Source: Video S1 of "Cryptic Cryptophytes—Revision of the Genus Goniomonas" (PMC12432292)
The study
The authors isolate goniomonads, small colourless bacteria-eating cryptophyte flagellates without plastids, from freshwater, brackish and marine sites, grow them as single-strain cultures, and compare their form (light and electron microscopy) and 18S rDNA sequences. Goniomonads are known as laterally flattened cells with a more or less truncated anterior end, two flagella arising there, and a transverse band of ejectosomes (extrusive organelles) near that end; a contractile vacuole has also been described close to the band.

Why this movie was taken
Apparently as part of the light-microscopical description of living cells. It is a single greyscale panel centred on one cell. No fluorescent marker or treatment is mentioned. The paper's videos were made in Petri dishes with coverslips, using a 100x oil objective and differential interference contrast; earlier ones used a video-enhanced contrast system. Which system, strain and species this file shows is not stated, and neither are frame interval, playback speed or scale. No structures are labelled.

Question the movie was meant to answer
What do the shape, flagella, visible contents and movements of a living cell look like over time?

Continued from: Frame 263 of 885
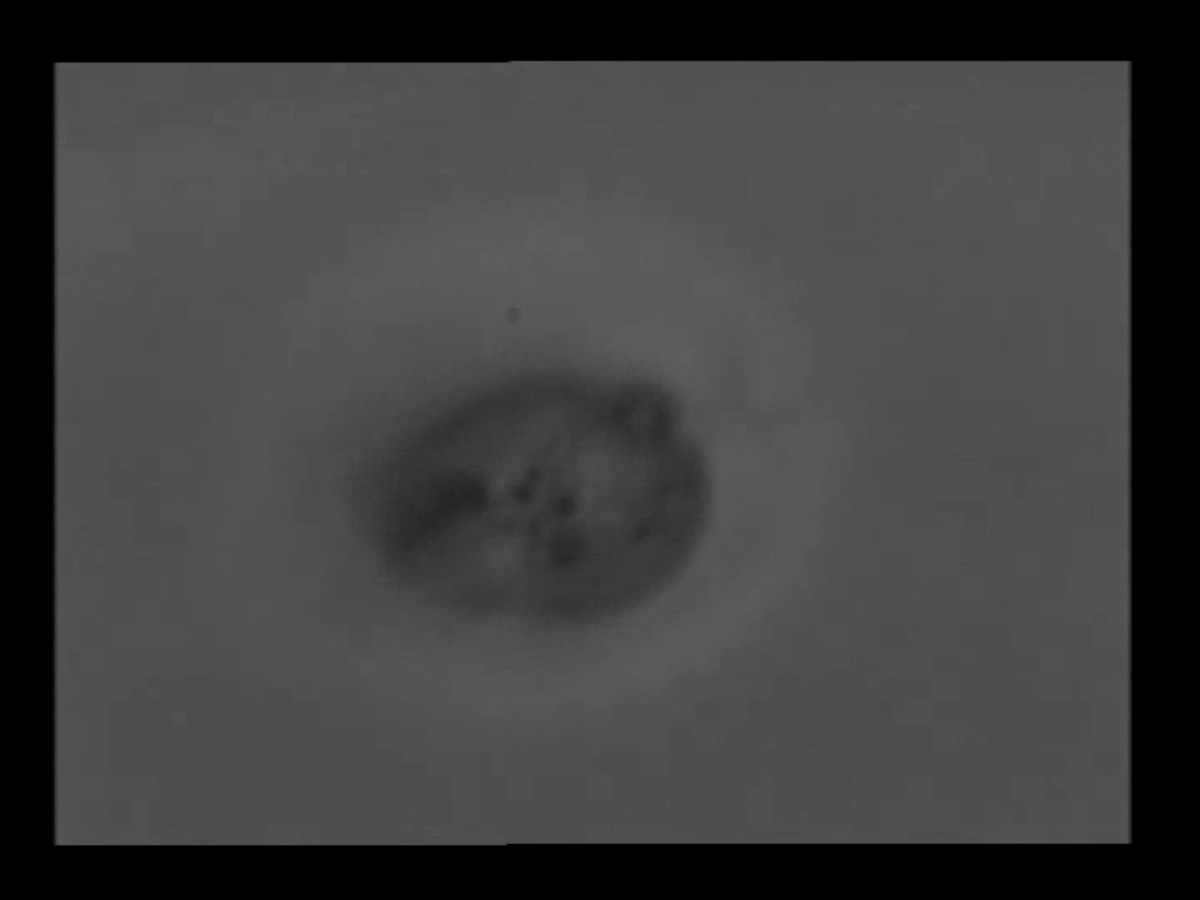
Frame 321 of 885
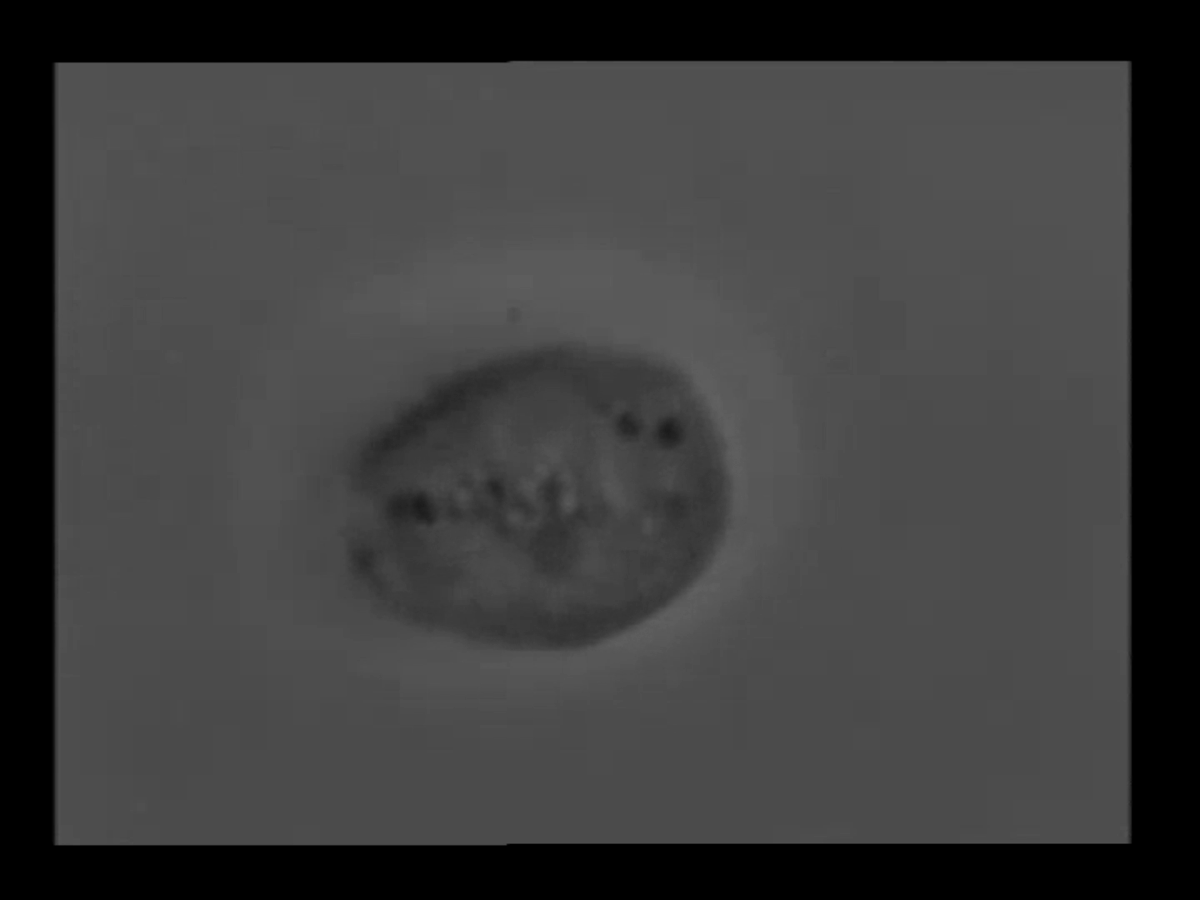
The goniomonad stays at rest while the focus travels back through its body, and this return tests several earlier readings. The dense oblique bar separates again into the lengthwise row of granules, so they had blurred together rather than fused. The outline broadens as its margin sharpens, which again argues for a tapering cell seen at different depths and against contraction.

The rimmed body at the corner opposite the presumed flagellar end gives way to the familiar pair of granules. I now think my vesicle was probably their defocused image, so it is poor evidence for a contractile vacuole and no longer a reason to doubt which end is anterior.

The pale gap between two lips reappears at the presumed flagellar end. Its return at a similar focus strengthens the case for a real depression, though no flagellum can be seen emerging there.

The faint marks outside the opposite corner briefly sharpen into a short rod and then fade, so they were probably a bacterium, not a flagellum. No capture is visible.

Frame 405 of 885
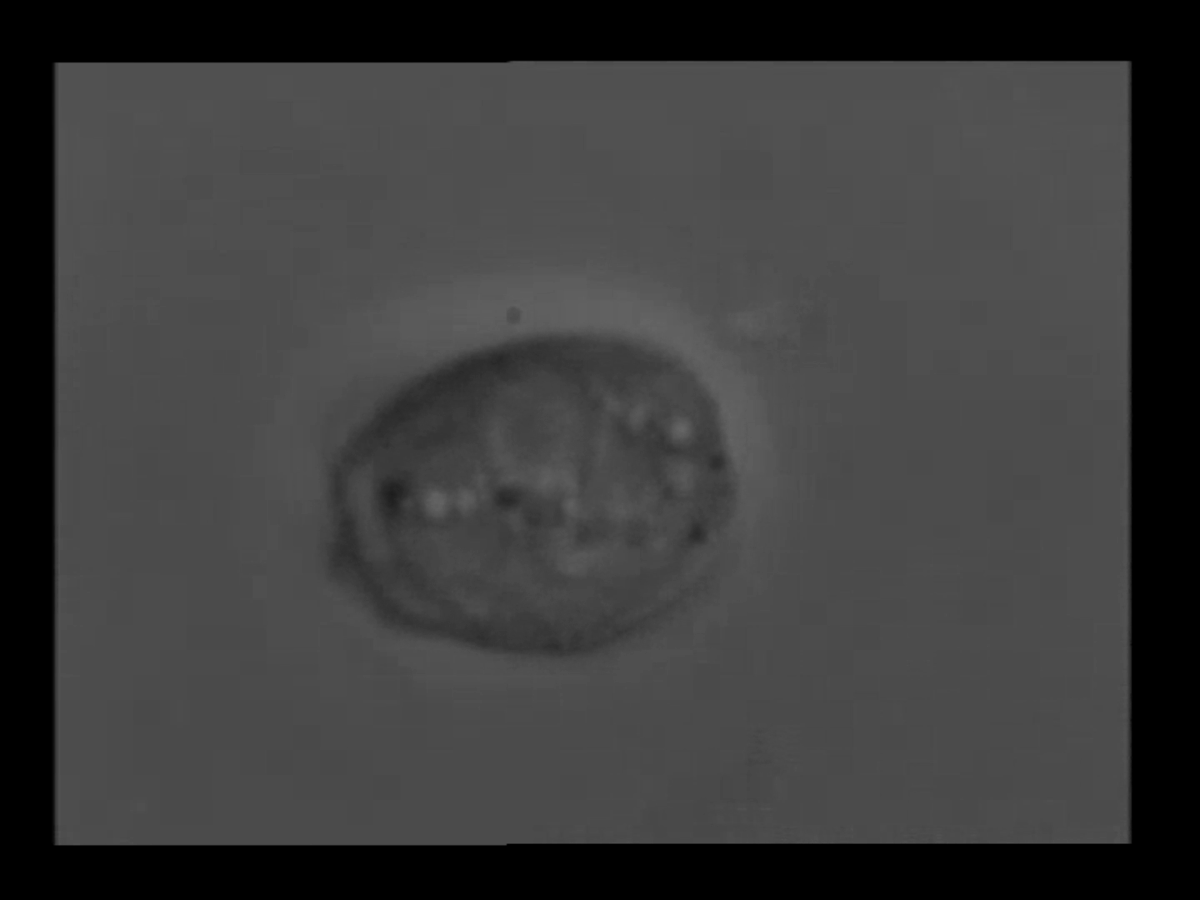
The goniomonad stays at rest while the returning focus brings another layer of its body into view. The paired rear granules and part of the lengthwise row turn from dark to bright without moving, so their contents need not have changed. The pale rounded body between that row and the cell margin regains its concentric outline. Its stable size and position again fit a nucleus better than a pumping vacuole. Small dark granules also emerge along the rear margin, probably cortical bodies that were out of focus.

At the presumed flagellar end, the two lips give way to a continuous margin with a second contour inside it. If the gap is a depression, it therefore probably opens through only part of the cell's thickness. The inner contour could be its wall, a flagellum lying close to the cell, or the ejectosome region; no separate ejectosomes are resolved.

A large neighbouring cell passes quickly, and a probable bacterium tumbles near the rear margin before fading from view. The resting cell shows no visible response or capture.

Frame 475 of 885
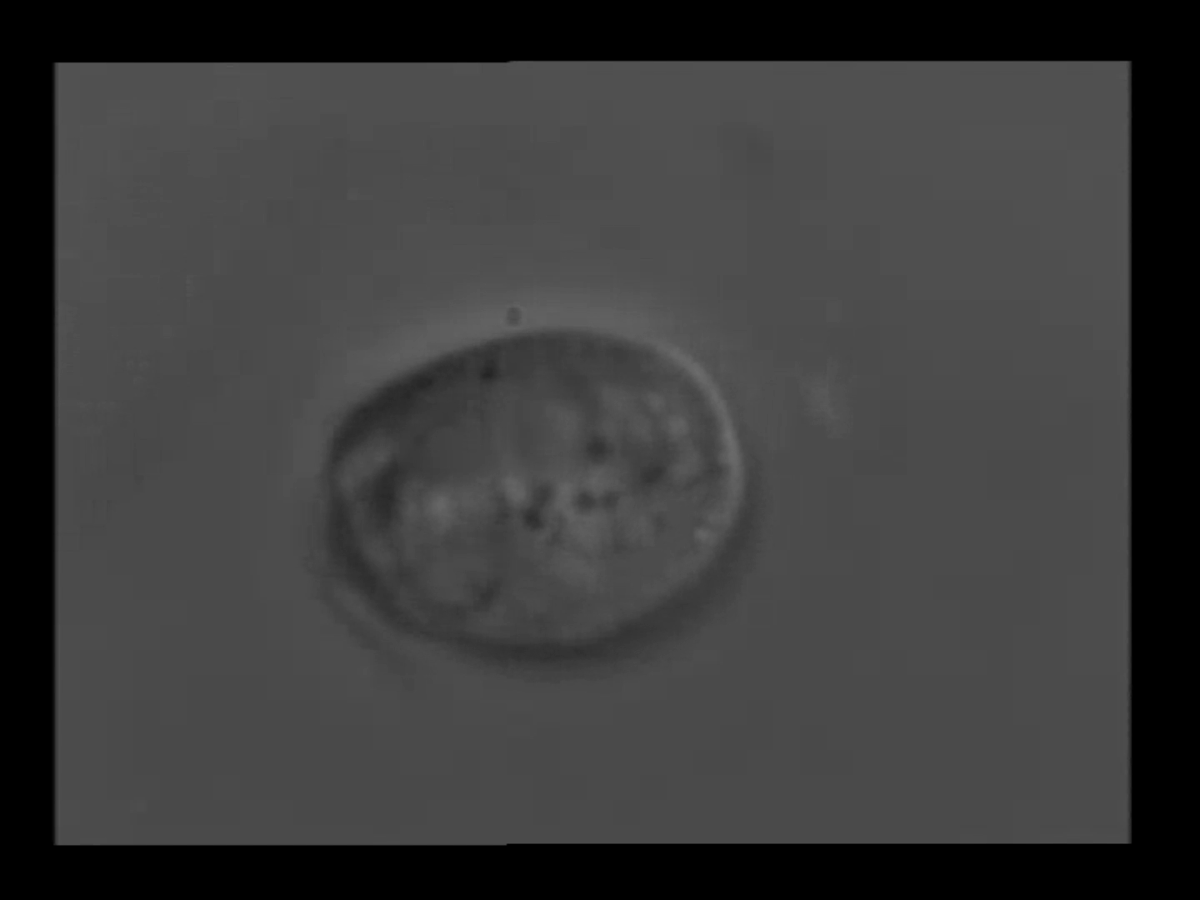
The goniomonad stays at rest, and the moving focus now reaches the layer where its presumed flagellum lies. A faint filament emerges gradually just outside the margin near the presumed flagellar end, running obliquely past the body much as the trailing flagellum did early on. Its return supports my view that it went out of focus and was not withdrawn. It shows no clear beat.

The dense anterior patch lengthens into a short bar roughly parallel to the anterior face. That direction suits a transverse ejectosome band better than the lengthwise granule row did, but no separate ejectosomes are resolved. Behind it, a faint rounded contour appears late, possibly the early anterior compartment seen again at depth; this still shows no pumping.

The probable nucleus loses its crisp outline while dark granules sharpen in mid-cell and one under the side margin, as expected from refocusing. Large blurred bodies, probably swimming cells, pass twice without a visible response, and a probable bacterium drifts off the rear, uncaptured.

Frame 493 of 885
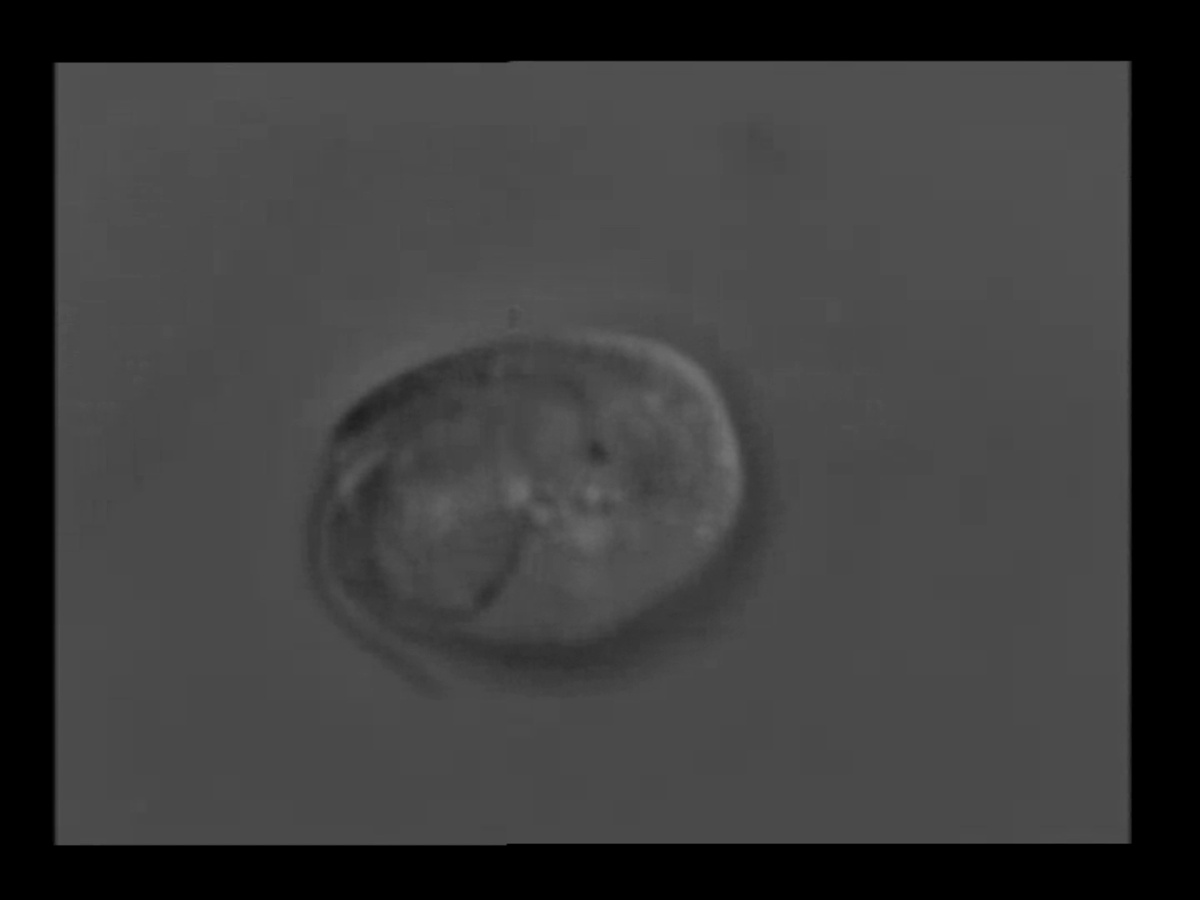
The goniomonad stays at rest, and the focus settles into the layer that holds its flagellum and large anterior compartment. The filament sharpens steadily and can now be followed from around the anterior margin to its free end beside the body. A second line runs close along that margin, perhaps the other flagellum or just the optical edge of the first. Neither shows a clear beat.

The compartment's far wall grows from a short dark streak into a continuous curve reaching the mid-cell granules, with no obvious swelling. Compartment and flagellum faded together earlier and now return together, at much the original size and position. That favours a persistent structure lost to defocus over a vacuole that emptied, though an unseen pumping cycle remains possible. It could be a large vacuole, or a surface fold or depression.

The short anterior bar becomes a curved band again as the mid-cell granules turn from dark to bright in place. Its apparent length therefore depends on depth, and no separate ejectosomes are resolved.

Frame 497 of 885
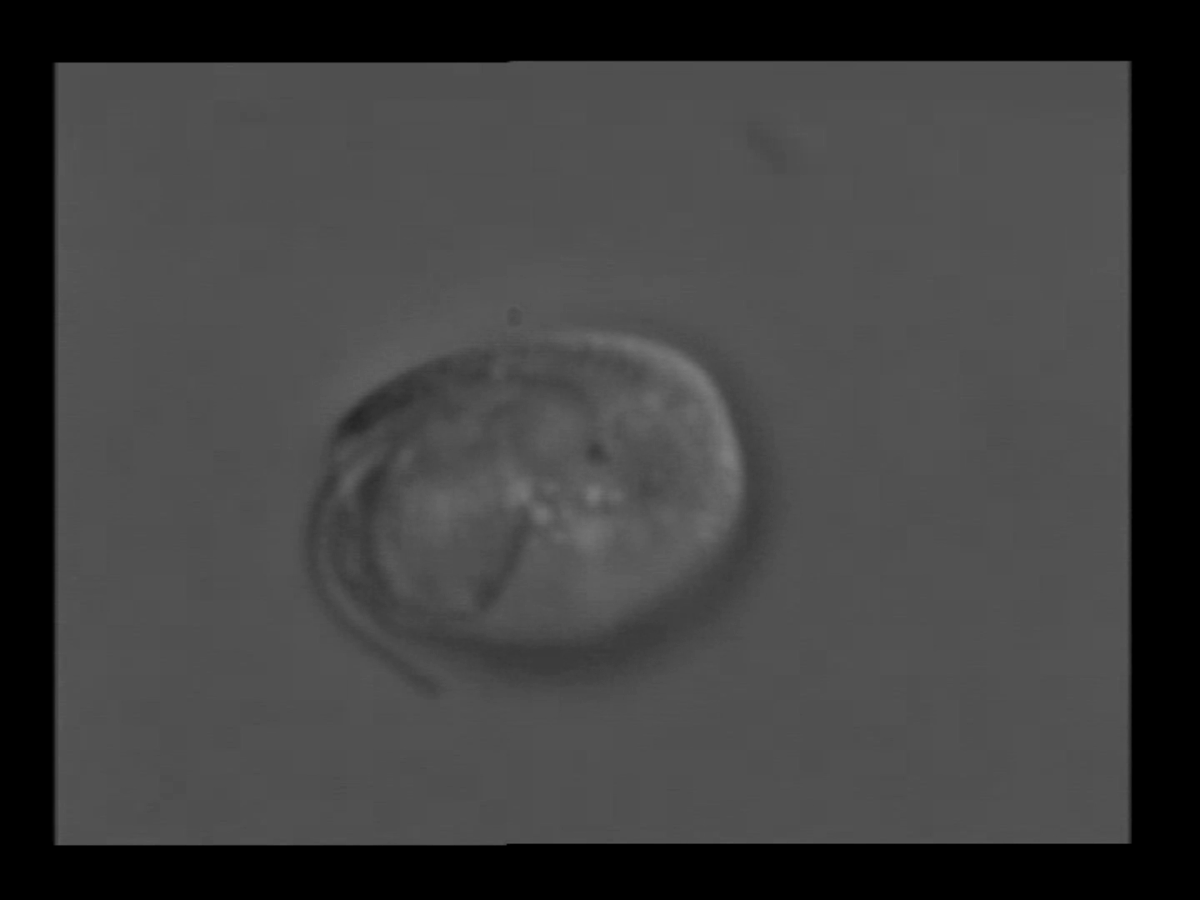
The goniomonad stays at rest, and its presumed flagellum lies still in clear view. The whole field brightens abruptly over these frames, probably an exposure change, so the filament's slightly stronger contrast need not mean any change in the flagellum. Its shaft and blunt free end stay thin and sharp, whereas a rapid beat of any size would blur them, so this flagellum is not merely beating too fast to see.

Its line can be traced round the anterior margin to a small notch at the angular corner, where a pale streak runs inward. That course fits a flagellum arising from an anterior depression and folded back along the cell. The attachment itself is unresolved, and so is whether the second line beside it is another flagellum.

The large compartment keeps its size. Its far wall still runs from the mid-cell granules toward the side margin, so there is no evidence of pumping. The rounded outline of the probable nucleus shows in its former position, beside a dark granule that has not moved.

A faint rod, probably a bacterium, becomes visible well away from the cell, with no contact or visible response.

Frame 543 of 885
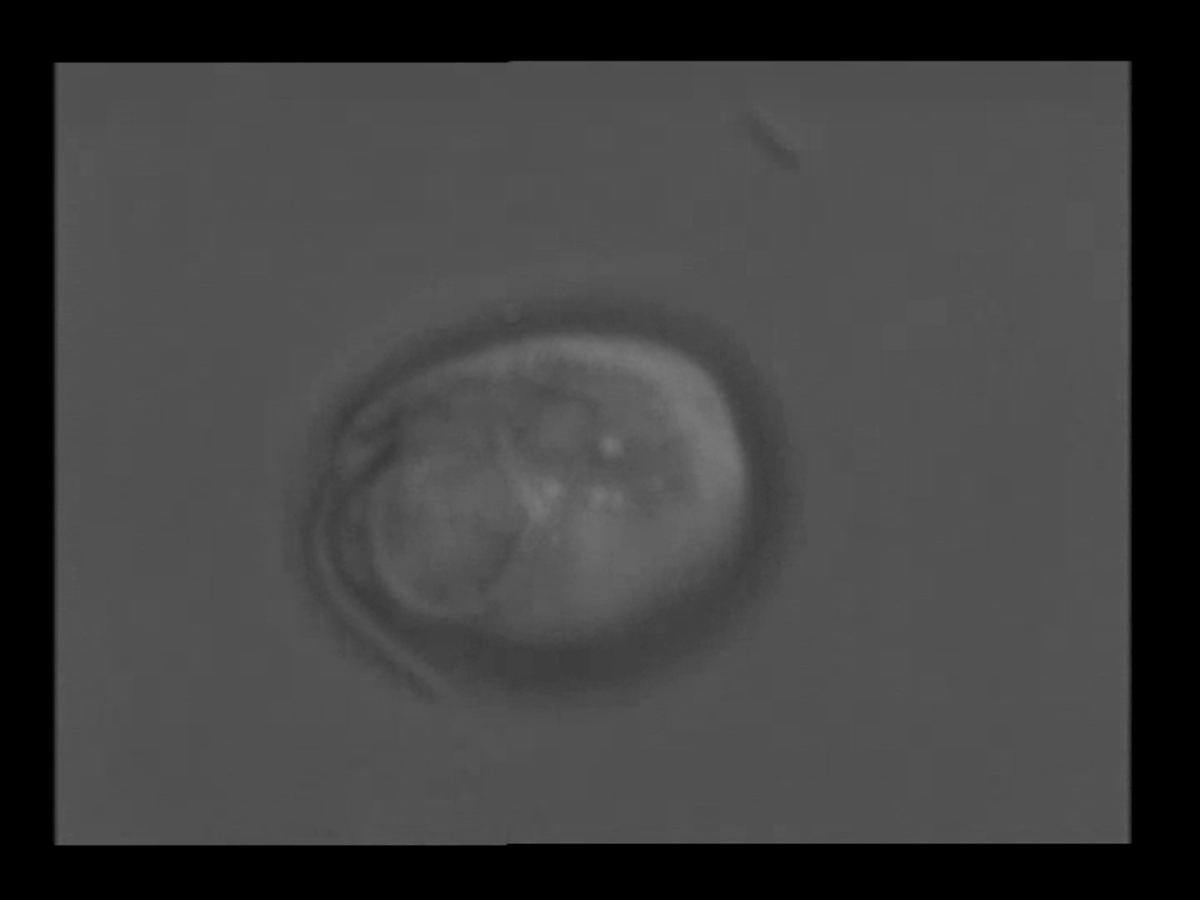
The goniomonad stays at rest, and its large anterior compartment now reads as a nearly complete rounded body. The far wall changes gradually from a straight dark streak to a fainter curve continuous with a pale contour on the flagellar side. This weakens the surface-fold reading and favours a large vacuole, though a rounded depression remains possible. The wall rounds as the whole cell changes contrast, so this is not evidence of filling, and no collapse is seen.

The granule beside the probable nucleus turns from dark to bright in place, and the dense patch at the angular corner dissolves into paler streaks, both as expected from refocusing. The flagellum keeps its course without a beat. Its single shaft now shows a pale core between dark edges, so the second line may well be optical.

A distant rod, probably a bacterium, sharpens without turning, so it may be stuck to the glass. Blurred bodies, probably swimming cells, pass briefly on two sides; the resting cell shows no response.

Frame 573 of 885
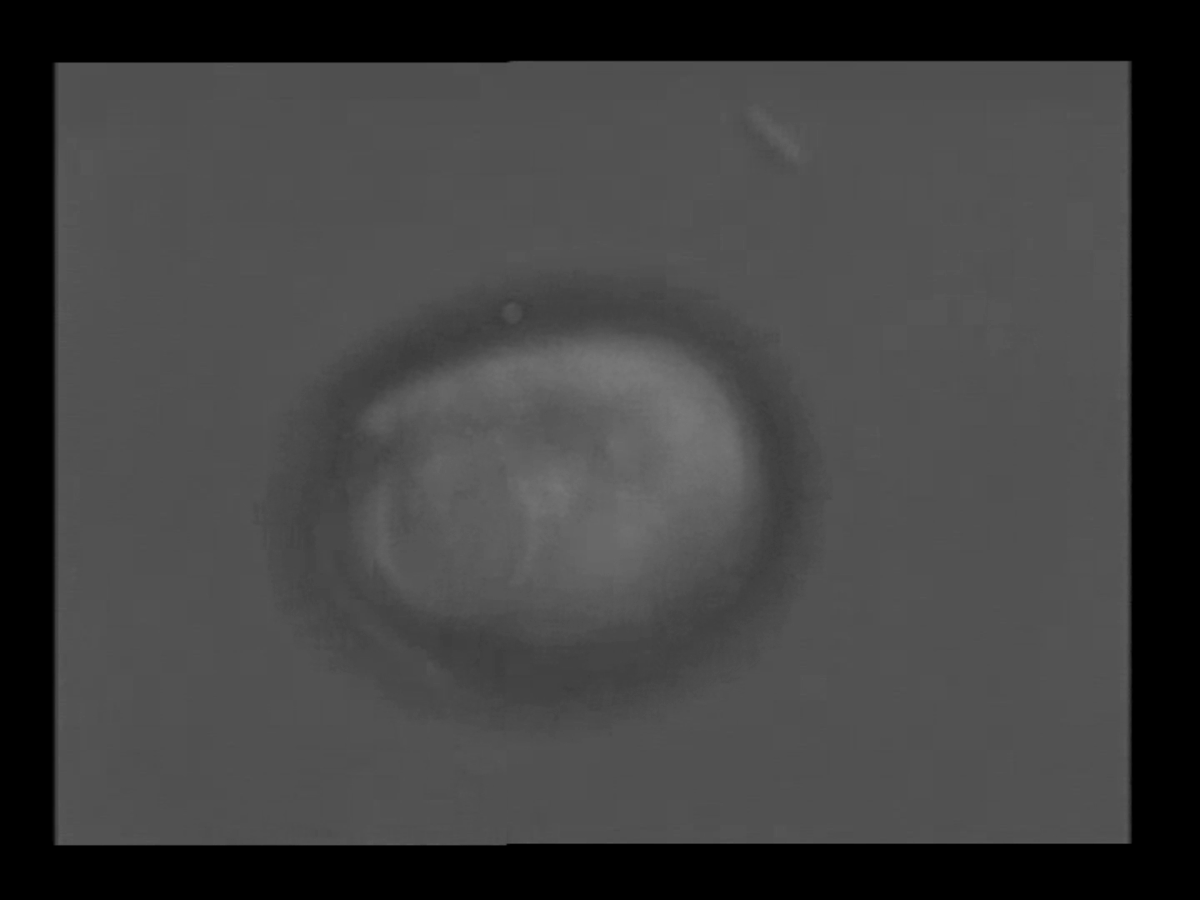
The goniomonad stays at rest while the focus seems to leave its body on the side where the flagellum and large compartment lie. Granules, probable nucleus and flagellum blur together, slowly at first and then faster, without shifting, so the flagellum has not been withdrawn.

The large compartment outlasts most of these contents. Its far wall turns from dark to bright, and both walls then fade at about their original separation. A vacuole discharging would draw its walls inward, so this loss of contrast is not emptying. Its persistence suggests a body that is deep or close to this face of the cell, most likely a large vacuole, but its function remains unproven.

At the angular corner, the paler streaks merge into one blunt lip above a dark recess, compatible with the anterior depression but too blurred to confirm it. The distant rod brightens in place, and a small round particle sharpens beside the cell without moving; both are probably stuck to the glass, and neither is captured.

